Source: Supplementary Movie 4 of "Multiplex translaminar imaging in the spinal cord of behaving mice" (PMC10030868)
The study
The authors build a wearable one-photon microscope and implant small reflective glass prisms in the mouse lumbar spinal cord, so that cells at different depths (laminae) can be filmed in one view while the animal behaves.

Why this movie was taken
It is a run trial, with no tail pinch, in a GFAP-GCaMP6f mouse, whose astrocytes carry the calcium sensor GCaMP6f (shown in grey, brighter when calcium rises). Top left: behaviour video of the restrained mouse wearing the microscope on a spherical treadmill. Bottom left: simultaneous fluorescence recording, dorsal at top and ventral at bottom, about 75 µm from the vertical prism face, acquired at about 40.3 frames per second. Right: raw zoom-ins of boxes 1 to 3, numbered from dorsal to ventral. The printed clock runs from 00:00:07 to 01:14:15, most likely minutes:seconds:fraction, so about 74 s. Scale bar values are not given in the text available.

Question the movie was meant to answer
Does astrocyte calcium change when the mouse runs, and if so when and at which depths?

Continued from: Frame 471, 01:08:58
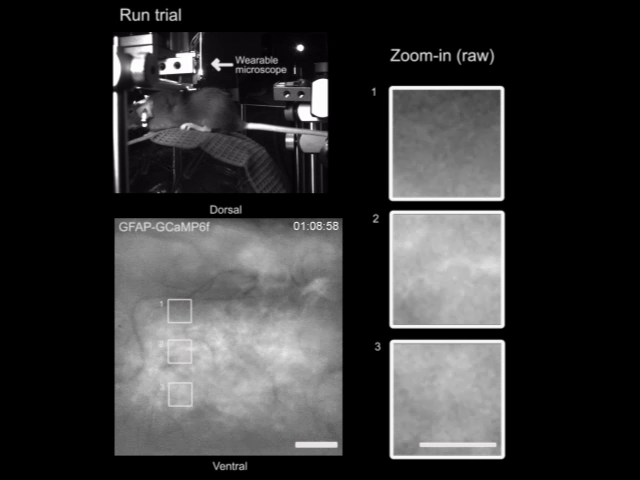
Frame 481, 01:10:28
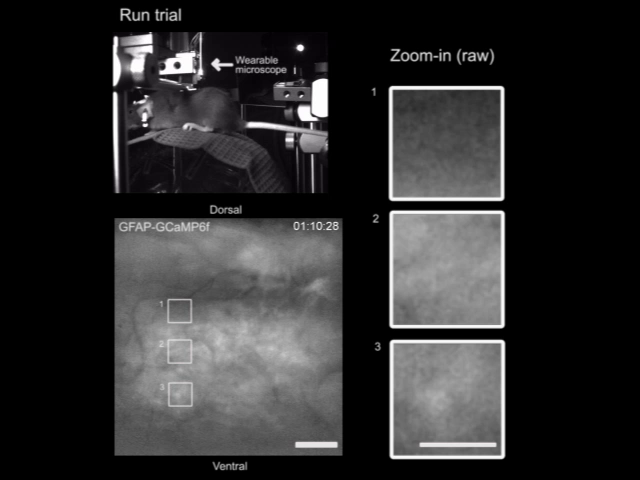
The astrocytes keep clearing calcium at every depth over these 1.5 s, except that a small site in the deeper tissue stays bright. GCaMP6f falls almost step by step in box 1, still fastest and from its dorsal edge, and in box 2, where the faint streak is gone by about 69.7 s. The background of box 3 fades as well, but a compact patch near its centre emerges by 70 s, is clearest around 70.1 to 70.3 s and persists to the end, its own brightness hardly changing while its surroundings dim.

A deep patch also stood out during recovery from the first transient, so this may be a soma or process cluster that activates late or clears slowly while the fine processes around it empty. Falling haze from those processes would also unmask it, and the bright structure near the vessels sharpens at about the same time, so refocusing may contribute; a fresh local calcium release is therefore not established.

The mouse's hindpaw stays planted and no stride occurs, but its body and the treadmill shift slightly from about 69.6 s, so small tissue motion could help bring the patch into view.

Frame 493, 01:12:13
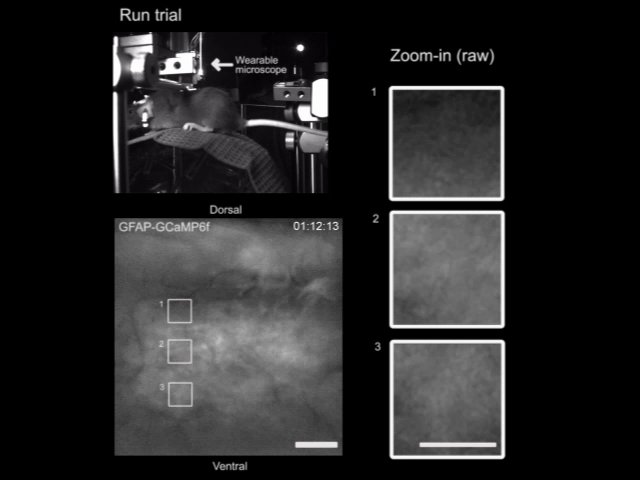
The deeper astrocytes now lose their last distinct hotspot, and calcium keeps falling at every depth. The compact GCaMP6f patch in box 3 stays bright to about 70.8 s, weakens by 71.1 s and merges into the fading background by about 71.6 s, so it stood out for little more than a second. The bright structure near the vessels is still crisp as the patch disappears, so a real calcium fall there is likelier than refocusing alone. That fits a soma or process cluster that activates or clears late, though a brief local release remains possible.

Boxes 2 and 3 dim at a similar pace and box 1 is nearly black at its dorsal edge, the same recovery order as in the first transient. The mid-depth tissue still glows, so pumping back to rest is unfinished.

The mouse's hindpaw stays planted and only its tail shifts slightly. No new rise has appeared about seven seconds after the last clear stride, so the drive behind this transient has probably ended.

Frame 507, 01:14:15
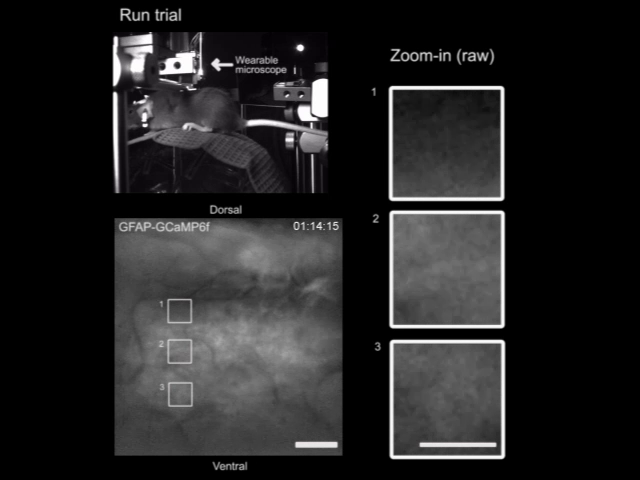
The astrocytes continue a slow return toward rest over these last two seconds, without renewed calcium release. GCaMP6f fades gently at all three depths and is almost level after about 73 s: box 1 stays darkest at its dorsal edge, box 3 loses more of its haze, and box 2 changes least in proportion. No hotspot returns, and a bright spot beside box 2 softens, although vessels nearby sharpen, so focus may contribute. The shallow slope fits pumps working more slowly as calcium falls, but every box is still well above the level it held before this transient, and the movie ends before full recovery.

The mouse stays planted, which again fits a calcium drive that wanes once stepping stops. Across the trial, three large widespread rises followed bouts of stepping, becoming visible within about two seconds, and smaller rises accompanied postural shifts near 9 s and from 34 s. The boxes rose nearly together in the first two large events, and box 3 clearly lagged only in the third. Movement, or the arousal accompanying it, therefore probably recruits astrocytes at all the depths imaged, in a graded way. Noradrenaline through Gq and IP3 remains a plausible but untested cause.

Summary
Spinal astrocytes signal by releasing stored calcium, typically through Gq-linked receptors and IP3, and then pump it back. In other work, noradrenaline released during locomotion or arousal drives this in brain astroglia [PMC7710743], and descending noradrenergic axons act on dorsal-horn astrocytes [PMC12971058].

Here the astrocytes gave only small responses for about 40 s while the mouse mostly sat still: a weak, shared rise around a posture change near 9 s, quiet to about 34 s, then a larger rise during postural shifts, cresting near 37.7 s. After the hindpaw and treadmill moved at 40 s, GCaMP6f climbed broadly, steeply from about 41.4 s. It peaked near 44.1 s in boxes 1 and 2 and about 0.3 s later in box 3, then declined over several seconds to a plateau above the quiet level. Renewed movement near 50.4 s and a stride near 52.2 s preceded a second rise, about a third as large, which peaked near 54.4 s in all boxes. The most sustained stepping, from about 61 s, preceded the third rise, the largest in boxes 2 and 3 but not in box 1. It paused near 65 s in the shallower boxes, then surged again to peak near 67.6 s everywhere. Calcium then fell with the mouse planted, but had not returned to its starting level at 74 s.

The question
Largely answered for this mouse. Astrocyte calcium rises around bouts of movement in all three boxes, becoming visible about half a second to two seconds after movement starts and peaking four to seven seconds after it. The mid-depth tissue gains most; the most superficial and the most ventral tissue gain less. Compare quiet (00:28:14) with the early first rise (00:42:19), the third transient (01:06:21) and incomplete recovery (01:14:15).

Three large repeats and two small ones make coincidence unlikely, but this is one mouse making short bouts rather than a long run. The result contrasts with earlier upper dorsal-horn imaging, in which running alone evoked no large coordinated astrocyte events [PMC4853475]; depth and method differ. The movie cannot separate locomotion from arousal, or identify the transmitter, and the first small rise began about a second before visible movement. Vessel contrast does not drop for long during the rises, so lasting defocus is an unlikely cause, but brief tissue shifts occur with steps, and blood absorption is uncontrolled. A calcium-insensitive reference would strengthen the claim. Box depths cannot be assigned to particular laminae from these frames.

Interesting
1. Depths responded nearly together in the first two large events, with half-rise times within about 0.2 s, but box 3 trailed box 2 by about half a second in the third. A shared broadcast drive, with local differences in receptors or stores that change between events, would fit better than a fixed delay with depth. Moderately sure of the timing, unsure of the cause. Test: measure onset times across many mice, with a noradrenaline sensor at each depth.

2. Calcium did not visibly follow individual strides, and response size broadly grew with the amount of movement, down to small postural shifts. Yet the second bout gave only about a third of the first response, and small shifts soon after large transients gave almost none, so a partly refractory state is possible, as seen in cortex [PMC10278990]. Fairly sure there was no stride-locking in the few strides seen; the grading and refractoriness rest on few events. Test: motorised bouts of set duration and spacing with pupil tracking, with and without α1-receptor block.

3. A compact patch in box 3 stood out at the same site near 46, 54 and 67.5 s, with a neighbouring one near 70 s. Only at 67.5 s did it clearly surge; near 46 s it was merely fading more slowly than its surroundings. It could be a soma or process cluster. Low confidence, because refocusing and lifting haze may contribute. Test: two-photon imaging with a static red marker, and IP3R2-knockout mice.

